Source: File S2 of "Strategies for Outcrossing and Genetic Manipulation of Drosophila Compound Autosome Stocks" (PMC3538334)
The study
The authors develop ways to bring mutations and transgenes into Drosophila stocks carrying compound autosomes. In C(2)EN flies both copies of chromosome 2 share one centromere, giving a metacentric chromosome with arms twice the normal length, joined through Y-heterochromatin. They built a C(2)EN stock carrying a fluorescent histone.

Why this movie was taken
To follow chromosomes live in third-instar larval neuroblasts of the new strain, for comparison with control cells carrying the same marker. The file has no descriptive caption; from the file number and order in the text it is most likely the C(2)EN movie, with File S1 the wild-type control. Chromosomes are labelled with the histone HisH2Av-mRFP1 (HisRFP), shown in cyan. Single panel. The printed clock runs from 0 to about 11 min 53 s over 28 frames (about 26 s apart if evenly spaced). The first and last frames show differently arranged nuclei; whether the field or focus shifted is not stated. No scale is given.

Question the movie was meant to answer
How do the chromosomes of a dividing neuroblast with the compound second chromosome behave as the cell goes through mitosis?

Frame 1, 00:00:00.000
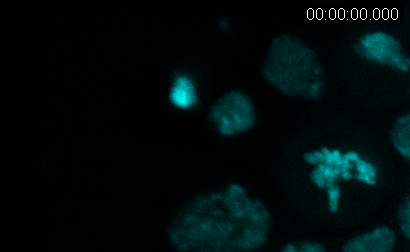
A neuroblast in the larval brain is in mitosis, with its chromosomes condensed and gathered into a ragged band, consistent with late prometaphase or metaphase. HisH2Av-mRFP1 is built into nucleosomes, so it reports chromatin: the mitotic chromosomes stand out as discrete arms, while the surrounding rounded nuclei, with dimmer, more diffuse histone, are in interphase or perhaps early prophase. One small, very bright, compact nucleus may be dying or condensed; a single frame cannot tell.

Neuroblasts are stem cells that normally divide asymmetrically, renewing themselves and budding off a smaller daughter. Spindle microtubules capture kinetochores and align the centromeres, and the checkpoint delays anaphase until all are attached. Cohesin is then cleaved and the sister chromatids move to opposite poles, trailing their arms.

In C(2)EN, one centromere must carry both copies of chromosome 2, on arms twice the normal length. The test is whether such arms clear the midzone before cytokinesis. Here a straight, thick arm projects well away from the band and another part loops at one end. The projecting arm is probably part of the compound chromosome, since arms can hang off the plate while their centromere sits on it, but the histone marks every chromosome alike. No sister separation is visible yet.

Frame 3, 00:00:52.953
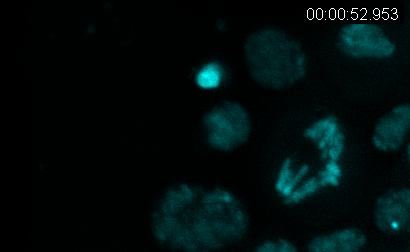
The neuroblast has entered anaphase: its sister chromatids are moving toward opposite poles. The first frame therefore caught the end of metaphase, since two dense masses were already resolving at opposite sides of the chromatin by 26 s. By 53 s they stand clearly apart, with finger-like arms trailing inward from the lower set. That geometry fits kinetochores leading and arms dragging behind. Probably the checkpoint has been satisfied and separase has cleaved cohesin, letting shortening kinetochore microtubules and spindle elongation pull the sisters apart.

Separation is incomplete along one side, where a thick strand of chromatin still runs between the two sets. Double-length arms would be the last to leave the midzone, so this is probably compound chromosome 2. Still, trailing arms from opposite sisters overlapping in one optical plane would look the same as a continuous bridge. Whether the strand clears will separate mere lag from a failure to disjoin.

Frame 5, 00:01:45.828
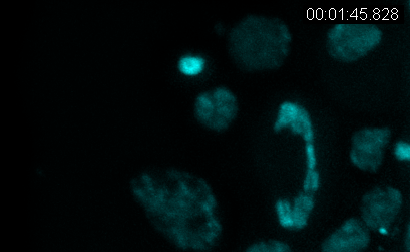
The neuroblast is now well into anaphase, and most chromosome arms have cleared the midzone while one set has not. The leading ends of the sister sets are about one third farther apart than at 53 s, with both intervals contributing, the first more. Diffuse histone in the cytoplasm faintly outlines the cell, which has lengthened from round to oval along the division axis. Spindle elongation (anaphase B) is therefore probably adding to kinetochore-fibre shortening, although the spindle is unlabelled. The short finger-like arms have drawn in against their own poles, as expected once sister cohesion is lost.

The remaining strand, along one side of the spindle, has lengthened and thinned as the poles part. That supports very long arms trailing from their centromeres, and strengthens the case for compound chromosome 2. The strand is divided by dim narrowings, and part of it looks double, so it may be arms from opposite sets meeting or overlapping near their tips. A stretched, still-linked bridge remains possible: entangled sister DNA would also thin under tension. No clear break is visible yet.

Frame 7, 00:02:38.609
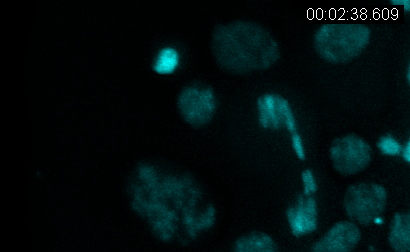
The neuroblast's last lagging arms have come apart, so the strand running between the sister sets was probably long trailing arms meeting near their tips, not a failure to disjoin. A narrow dark gap had opened in it by 2 min 12 s and is wider now, leaving chromatin trailing from each set. The end segments, from a dim narrowing to the tip, are similar in length, and their summed histone signals agree within about 10%, as expected of sister chromatids sharing the chromatin equally. The one trailing from the lower set is wider and shows two parallel lines. It may be the two long arms of one compound chromatid lying side by side, with the narrow, brighter segment opposite being the same pair seen edge-on. That is a guess, as is a heterochromatic junction at the narrowing.

The poleward ends are only about 15% farther apart than before, so separation is slowing, probably in late anaphase B. Topoisomerase II may have had to remove residual entanglements before these tips could part. A thin, histone-poor thread or an out-of-focus link could still span the gap. The faint cytoplasmic histone shows the cell already tapering toward the lower set, so furrowing has probably begun and the extended arms still have to be drawn clear of it.

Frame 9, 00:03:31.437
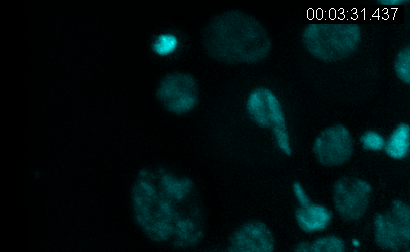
The neuroblast is passing from late anaphase into early telophase, with each sister set rounding up into a compact daughter nucleus while a long arm still trails behind. The separate arms have merged into smoother masses, and the upper one has dimmed while the lower has not. That suggests decondensation on the upper side. Envelope reassembly may be starting: in neuroblasts with normal-length arms, nuclear pore protein returns to the chromosomes about 3 min after anaphase onset, slightly later with trailing arms (PMC5569077).

The gap between the trailing tips has more than doubled, while the poleward ends are only about 5–8% farther apart. All of that gain came before 3 min 5 s, so spindle elongation has nearly or fully finished, and much of the extra clearance comes from the lower arm drawing in. The upper arm stays almost as extended, so the sisters are no longer symmetrical. This favours complete disjunction over a persistent bridge.

Faint cytoplasmic histone now marks a large, rounded cell around the upper nucleus, ending in a border between the two arm tips. The furrow has therefore ingressed there, at least in this plane, without trapping the arms. The upper daughter is probably the renewed neuroblast and the lower, in a much smaller cell, the ganglion mother cell.

The upper arm's narrowing has faded, which weakens my earlier guess of a fixed heterochromatic junction.

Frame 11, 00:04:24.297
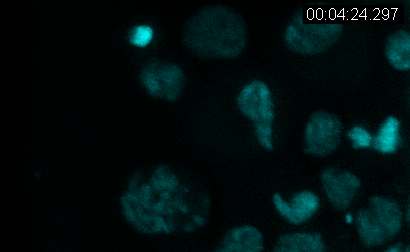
The neuroblast has stopped moving its sister sets apart and is now packing the long trailing arms into two telophase nuclei. The poleward ends are no farther apart than before, allowing for drift of the whole field, so spindle elongation is probably over. Even so, the gap between the arm tips has widened by about half.

Most of that clearance comes from the lower daughter, whose arm has shortened and swung away from the division axis, making its chromatin comma-shaped. An arm free to fold sideways is not under tension, which further favours complete disjunction. The tight space of the small daughter cell, or the furrow border that faint cytoplasmic histone shows between the sisters, may have pushed it aside; neither force is reported here.

The upper arm keeps nearly its full length but has thickened, and its nucleus shows paler, textured chromatin, consistent with decondensation beginning before the arm is retracted. In other neuroblasts with trailing chromatids, the arm stays free of nuclear pore protein until it reaches the main mass, and completion of the envelope is delayed (PMC5569077). The upper nucleus may likewise be waiting for its arm before sealing, though no envelope marker shows this.

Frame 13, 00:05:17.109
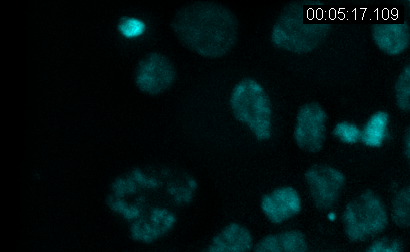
The two daughters are now absorbing their long arms into rounding telophase nuclei, the last step in packaging the very long chromosome. In the lower daughter, the sideways arm and the main mass fill in toward each other until the comma becomes one compact block, without yet enlarging or dimming. The upper arm has shortened only modestly and has mostly widened at its base, turning the nucleus into a teardrop while its area grows by about 15% and its chromatin pales. Decondensation is therefore under way in the upper nucleus first. Elsewhere, neuroblast nuclei grow strongly at this stage while those of ganglion mother cells stay small, because the larger cell holds most of the spare nuclear membrane (PMC8491657). The poleward ends hold their distance, and no histone-positive strand links the sisters.

Meanwhile, the large nucleus nearby, probably another neuroblast, appears to be advancing through prophase. Its mottled chromatin has resolved into thick clumps around a histone-poor centre, consistent with condensin-driven compaction of chromosomes near the nuclear envelope. Its surrounding cytoplasm is still dark, so soluble histone remains inside the nucleus and the barrier is probably intact. A focus shift could contribute, but not easily explain the sharper clumping. It may offer a second mitosis to follow.

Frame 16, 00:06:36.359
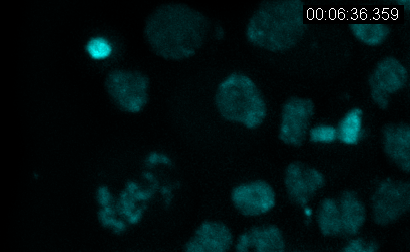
The large neighbouring cell, probably a neuroblast, has passed from prophase into prometaphase. Its nuclear barrier has evidently become permeable: diffuse histone, confined to the nucleus at 5 min 17 s, begins to leak around it by 5 min 43 s and fills a large round cell by 6 min 36 s. In other neuroblasts the barrier is lost at prometaphase although a surrounding membrane persists (PMC8491657). Its thick chromatin clumps meanwhile gave way to thread-like arms across the nuclear region, then gathered into a smaller, lopsided cluster with a few arms lying apart. Microtubules can now capture kinetochores and probably draw the chromosomes together, although neither is labelled. Rotation or a focus shift could explain part of the rearrangement. No metaphase plate has formed, and the outlying arms cannot yet be assigned to compound chromosome 2.

The first neuroblast's daughters are rebuilding interphase-like nuclei. The upper nucleus has widened, its area growing by nearly a fifth, and has reduced its long arm to a blunt bump, supporting absorption by an expanding nucleus. The lower nucleus has become a smooth oval. Both show a paler centre, perhaps a reforming nucleolus. The lower nucleus stays brighter, as expected if equal chromatin occupies a smaller volume.

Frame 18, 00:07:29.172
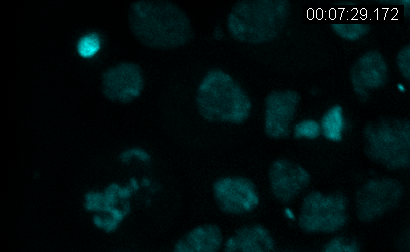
The second neuroblast is still in prometaphase, gathering most of its chromosomes into a tighter mass while at least one long chromosome or arm stays outside. The scattered arms have closed up into a dense cluster, with a few small pieces trailing from it, as expected while kinetochores are being captured and drawn toward the spindle equator. The outlying piece has become an arch, with its bend facing away from the cluster. It keeps roughly the same distance from the cluster once tissue drift is allowed for. It may be a metacentric chromosome held near one pole by its centromere, with its arms hanging back. Compound chromosome 2 would fit, but so would ordinary chromosome 3, or an arm whose base lies out of focus. An unattached kinetochore would keep the checkpoint active, and no sister separation is visible.

The upper daughter of the first division has almost finished absorbing its long arm: the bump has broadened into a smooth nuclear contour. The lower nucleus has enlarged only slightly, so the remaining changes are slow decondensation.

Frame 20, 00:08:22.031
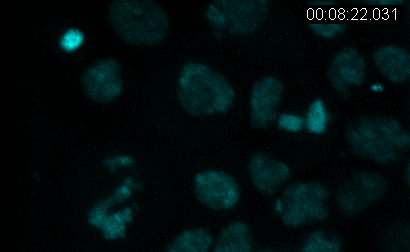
The second neuroblast is still in prometaphase, and its chromosomes keep shifting position without forming a plate. After allowing for tissue drift, the main cluster has moved toward the neighbouring nuclei, while the outlying chromosome has moved mainly toward the cluster's side of the cell. The two stay about equally far apart, so this looks more like the whole spindle tilting or shifting than successful congression, although focus could contribute.

Within the cluster, the small trailing pieces have joined into a thick limb reaching toward the outlying chromosome, and short arms now splay from the rest. That suggests kinetochore fibres are still reorienting chromosomes. The outlying arch has flattened into an uneven, lobed bar, so its curvature was transient and is weak evidence for a metacentric chromosome held at its centromere. No sister separation is visible, consistent with an unsatisfied checkpoint. Two minutes in prometaphase is not unusual for larval neuroblasts, so this does not yet show a delay caused by C(2)EN.

The first division's daughter nuclei barely change.

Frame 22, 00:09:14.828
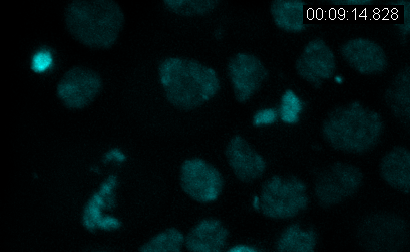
The second neuroblast is reorganising its main chromosome cluster from a lobed clump into a curved band, probably a step toward alignment, but the chromosomes are not all on one plate. The cluster first hollows into a crescent, then lengthens, taking up the limb that was reaching toward the outlying chromosome. Capture from both poles would draw centromeres toward the equator in this way, although a tilting spindle would also change the profile.

The outlying chromosome briefly becomes short and compact, then arches again, and its gap from the band stays open and ends slightly wider. It now lies beyond the band's end, roughly along its length. If that band is a forming plate, my earlier idea that this piece is held near a pole looks less likely: it may instead belong to a ring or curved plate that the focal plane cuts in two. Faint chromatin beside the gap fits that, but does not prove continuity.

No sister separation is visible, and the first division's daughters barely change.

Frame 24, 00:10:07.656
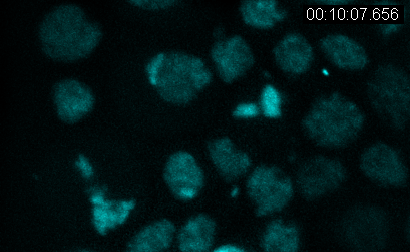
The second neuroblast remains in prometaphase. Its curved band has collapsed into a compact, roughly triangular mass, so my reading of the band as a step toward alignment now looks premature. The cluster mostly kept its lobed form until 9 min 41 s. Over the next 26 s, it shifted relative to the outlying chromosome, turning the line between them by far more than the surrounding nuclei rotated. Spindle rotation or tilting would do this, but so would a new optical section: the very bright compact nucleus nearby vanishes in the same step, probably by leaving focus.

The outlying chromatin is now a short bar pointing toward the cluster, which extends an arm back to it across faint, histone-positive chromatin. It could therefore be the distal part of one very long arm, as C(2)EN would provide, with its middle previously out of plane. Two chromosomes meeting end to end, or the overall brighter image revealing faint material, remain possible. No separating sister sets are visible, consistent with an active checkpoint.

The first division's daughters have each gathered dense chromatin into a bright patch at the nuclear edge, distinct by 9 min 41 s and clearer now. In the smaller nucleus it lies on the side facing away from its sister, where centromeres led during anaphase. It is probably pericentromeric heterochromatin clustering into a chromocentre, though no heterochromatin marker confirms it.

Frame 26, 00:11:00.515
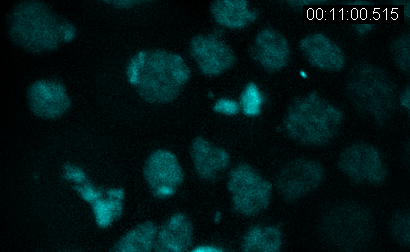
The second neuroblast is still in prometaphase, but its outlying chromatin is no longer set apart. By 10 min 34 s the gap to the main cluster had nearly closed, and by 11 min the bar, a longer middle segment and the cluster form one oblique, histone-positive chain with only a dim narrowing near its outer end. This supports one very long arm, as C(2)EN would provide, whose middle had been out of plane. Ordinary chromosomes lying end to end would look the same.

Relative to neighbouring nuclei, the cluster moves farther than the outer tip, so the whole array swings as it closes up. Spindle rotation, or kinetochore fibres drawing chromosomes toward a common equator, could do this, and a changing optical section may contribute. The chain could be a forming plate seen obliquely, but the broad cluster at one end argues against completed alignment. No sister sets separate, so the checkpoint is probably still active. The cell has now spent about five minutes since its nuclear barrier opened. Wild-type larval neuroblasts averaged 3.3 ± 0.9 min in prometaphase and a further 3.7 min in metaphase (PMC4660220), so alignment may be slow here, but one obliquely viewed cell under unstated conditions does not show a delay.

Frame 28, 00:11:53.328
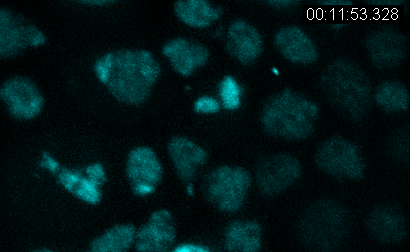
The second neuroblast has still not clearly reached metaphase. Its chromatin remains one elongated, oblique array with most of its mass at the inner end. The middle of the array fills out modestly and the whole array swings further than tissue rotation explains, while its length hardly changes. Balanced pulling from opposite poles could gather centromeres this way, though a tilting spindle or slightly different section would also change the profile. The broad cluster that argued against alignment last time is more compact but persists, so this is at best an incomplete plate.

A lobe still stands out from one side, and a narrower bar extends beyond the other end, joined by dim histone-positive chromatin. Arms can hang off a plate after their centromeres align, so these need not be unattached chromosomes. The first neuroblast also had a projecting arm just before anaphase, which makes a compound chromosome 2 arm plausible, not proven.

No sisters separate before the movie ends, about six minutes after this cell's nuclear barrier opened. That is consistent with continued checkpoint restraint and not beyond the roughly seven minutes that wild-type larval neuroblasts average in prometaphase plus metaphase (PMC4660220). Only the first division therefore tests disjunction: its long arms lagged, but visibly cleared the midzone.

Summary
Mitosis shares out chromosomes by pulling centromeres poleward, so arms trail behind, and the longest leave the midzone last. HisH2Av-mRFP1 shows chromatin, and its faint soluble pool outlines mitotic cells and reveals loss of the nuclear barrier; spindle and envelope are inferred. The first neuroblast began at late prometaphase or metaphase, with one arm projecting from its chromosome mass. Its sister sets were resolving by 26 s and clearly apart by 53 s. Short arms drew in by 1 min 46 s while a strand still spanned the midzone and the cell lengthened. A gap opened in the strand by 2 min 12 s, leaving long arms trailing from each set. Poleward movement had stopped by about 3 min 5 s, and by 3 min 31 s a cell border lay between the arm tips. The daughters then absorbed their arms, rounding up by about 7 min 29 s into a larger, dimmer nucleus in a large cell and a smaller, brighter one, as in asymmetric division. A second, probable neuroblast condensed its chromosomes around 5 min 17 s and lost its nuclear barrier from about 5 min 43 s. By 11 min 53 s its chromosomes formed an elongated array, not a clear plate, without separating sisters.

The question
Partly. One complete segregation shows very long arms lagging behind the others, stretching across the midzone, then coming apart and entering opposite daughters (53 s to 2 min 39 s, with absorption to 7 min 29 s). In the presumed wild-type control, File S1, the sister sets are fully apart within about 45 s of the last unseparated frame, with no strand. Here a strand persisted until between 1 min 46 s and 2 min 12 s. That supports both the inferred file identity and a real lag, although it is one cell of each and each image may be a single optical section. Long arms therefore slowed clearance without visibly blocking disjunction or leaving a lasting bridge. The second cell shows an outlying long arm or chromosome joining an incomplete array (6 min 36 s to 11 min 53 s), but no anaphase. About six minutes after barrier loss, it is not beyond the normal total of roughly seven minutes to anaphase (PMC4660220), so no arrest is shown. The histone marks all chromosomes, so assigning these arms to C(2)EN rests on length and the contrast with the control.

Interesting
First, the trailing end segments carried nearly equal histone signal, within about 10%, yet one looked double and wide and the other narrow and bright (2 min 12 s to 2 min 39 s). They may be the paired long arms of sister compound chromatids seen from different sides. The match is clear, the pairing a guess. Chromosome 2 FISH or a tagged locus on each arm would test it.

Second, the daughters packaged their arms differently: the lower arm folded sideways, while the upper shortened into a broadening bump as its nucleus grew. Cell size and the furrow between them could explain this. Trailing arms delay envelope completion in other neuroblasts (PMC5569077), so sealing may wait for absorption. I am confident of the shapes, not the mechanism. Imaging nuclear pore protein, membrane and myosin alongside histone in three dimensions would test it.

Third, an adjacent pair of bright, compact nuclei stayed condensed from 2 min 39 s to the end, while the neuroblast's daughters decondensed. They may be dying cells or small, compact progeny. Persistence is clear, identity is not. A caspase reporter, neuronal marker and longer imaging would decide.

